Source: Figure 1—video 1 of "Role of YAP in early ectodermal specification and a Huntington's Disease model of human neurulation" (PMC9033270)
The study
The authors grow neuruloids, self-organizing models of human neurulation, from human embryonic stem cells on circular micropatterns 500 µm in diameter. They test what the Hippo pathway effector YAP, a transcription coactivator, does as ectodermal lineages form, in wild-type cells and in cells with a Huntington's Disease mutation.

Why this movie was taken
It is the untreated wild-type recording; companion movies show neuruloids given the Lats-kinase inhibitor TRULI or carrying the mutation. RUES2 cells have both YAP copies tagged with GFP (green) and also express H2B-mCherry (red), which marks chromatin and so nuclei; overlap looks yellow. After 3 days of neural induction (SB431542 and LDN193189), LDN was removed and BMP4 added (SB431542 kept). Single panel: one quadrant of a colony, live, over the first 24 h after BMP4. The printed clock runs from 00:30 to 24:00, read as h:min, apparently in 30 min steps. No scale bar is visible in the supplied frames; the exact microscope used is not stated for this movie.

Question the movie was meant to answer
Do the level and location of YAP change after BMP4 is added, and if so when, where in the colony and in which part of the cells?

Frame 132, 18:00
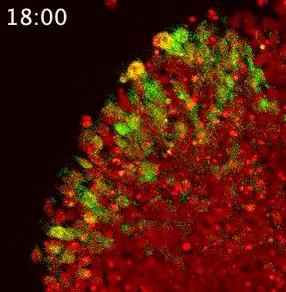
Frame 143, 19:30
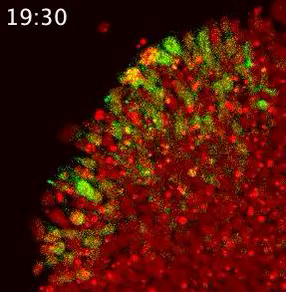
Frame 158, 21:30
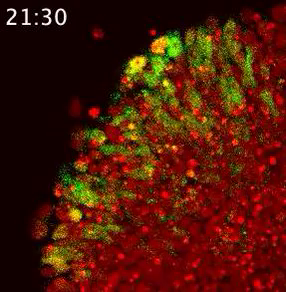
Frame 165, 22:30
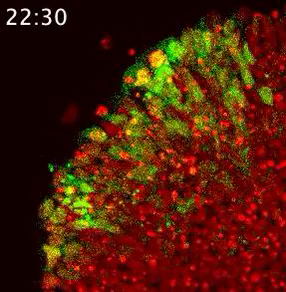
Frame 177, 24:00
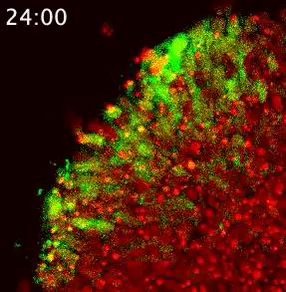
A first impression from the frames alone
Nuclear-sized, YAP-rich but H2B-poor bodies persist, then give way to smooth YAP-filled streaks. The frames show one or more rounded bodies with strong YAP-GFP and little H2B from about 17:30. One repeatedly has a small dim centre, at 18:30 and around 20:30 to 21:00. Two are discrete at 23:00, but by 24:00 a continuous, smooth, very bright streak occupies the area. Established knowledge: reporter transgenes can be silenced during differentiation, whereas the tagged endogenous YAP would remain visible. Inference: these may be cells that silenced H2B-mCherry and hold nuclear YAP, which would make overlap with H2B underestimate nuclear YAP in exactly the highest-YAP cells. The final change could be YAP spreading into cytoplasm, cell stretching or signal saturation.

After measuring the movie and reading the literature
Main green 'marker-poor' body is an ordinary YAP-bright nucleus
The clearest bright green body at the colony rim carries the red chromatin marker at every time point and looks marker-poor only because it is intensely green beside very red nuclei; a second, crowded body cannot be judged, and the late smooth streak is that saturated nucleus merging with green material lacking the marker.

What cannot be settled comes first. These cells had no DNA dye or membrane marker, so the decisive test cannot be run. Of the two green bodies described, one can be judged and one cannot.

During the first day after BMP4, cells at a neuruloid's edge raise YAP, and some concentrate it in nuclei. The first reader saw green bodies on the upper rim, judged them poor in H2B, and suggested that the reporter had been silenced in the highest-YAP cells.

Body 1 is clear in 14 of 14 time points. Its green climbs to near saturation while red stays at 98-131, in a round disc, against 37-82 in the surrounding ring. It is on the dim side of the colony (4th-32nd percentile of red peaks) but resembles an adjacent rim nucleus. It looks H2B-poor because its neighbour is extremely red (202-237). Its dim centre is shared by both channels at frames 136-147 and is green-only at others; a nucleolus is likely, since YAP is reported to be excluded from nucleoli, but this is inference.

Body 2, behind the bright cell, has red of 102-138 in 13 of 13 time points, but exceeds its ring by 1.2-fold in only 4. That red may belong to neighbours. It remains undecided.

The late streak has two parts. Its upper part still holds body 1's H2B disc. Its lower part is bright green with red of 21-34: H2B-free material whose source is unknown. The same scan shows that green does not bleed into red. About half of body 1's green pixels are clipped at the end, which removes texture. A transfer of YAP out of the nucleus is not shown.

The wider prediction also fails where I could count. No YAP-bright peak of 50 (this movie), 108 (TRULI) or 69 (HD) had red below 80, while 24, 15 and 23% of nearby random positions did. Against my reading, about a quarter to a third of peaks have no distinct red centre in this crowded tissue, so a rare H2B-negative cell could escape; and peaks repeat the same cells over time.

The paper reports sporadic nuclear YAP at the border, prints this very streak without comment (Fig 1C), and shows bright YAP bodies overlying DAPI nuclei in fixed colonies. Silencing is documented in other differentiating stem cells, but nothing measured here calls for it.

Verdict: body 1 is an ordinary YAP-rich nucleus of a kind already described; silencing is not supported; body 2 and the H2B-free streak are small open questions.

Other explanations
(1) H2B-mCherry silencing in YAP-high cells: body 1 about 3%, body 2 about 10%. For: dim side, body 2 unresolved, silencing documented in hiPSC differentiation. Against: stable red in body 1 for over 6 h and no YAP-high/H2B-free peak among 227 in three movies. H2B is long-lived, so transcriptional silencing without visible loss stays possible. (2) Anucleate bleb or fragment, or a nucleus outside the plane with YAP in cytoplasm: about 2% for body 1 (red disc against), about 20% for body 2 (13 of 13 red present but could be neighbours'). For the H2B-free lower streak this kind of reading - cytoplasm, bleb or overlying cell - is the leading one, source undecided. (3) Ordinary variation or slight defocus making H2B dim: compatible with the best explanation, likely. (4) Green-to-red bleed-through: about 2%, against a check. (5) Late YAP shift from nucleus to cytoplasm: possible, not shown; the nucleus remains saturated, and clipping is shown. Mean green rises 42 to 48 (frames 173-177) with constant red and background, so no gross jump in gain.

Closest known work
PMC9033270 (opened; source) is nearest: same cells, sporadic YAP-bright nuclei at the rim, DAPI overlap in fixed colonies. Left as new: only a per-peak check that YAP-bright spots retain H2B, which is a negative control, not a discovery. PMC7486942 (opened, passages): live native YAP with SiR-DNA, YAP excluded from nucleoli, which fits a dim centre; different cells. PMC8767199 (opened, passages): live YAP reporter in mouse embryos, H2B-RFP as injection control; H2B-poor/YAP-rich nuclei not mentioned in those passages. PMC7401084 (opened, passages): AAVS1 transgenes silenced in hiPSC differentiation over days; supports the premise only. PMC10876724 not opened, abstract only.

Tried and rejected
Progressive H2B loss in body 1: none. A YAP-high/H2B-free population: 0 of 227 peaks in three movies, with a nearby random-position control where red below 80 is found in 15-24%, so the test can detect low red. Bleed-through: rejected for body 1. End-of-movie gain jump: not seen. Own H2B disc for body 2: failed to resolve (4 of 13), so the first version's claim about 'the bodies' is narrowed to body 1.

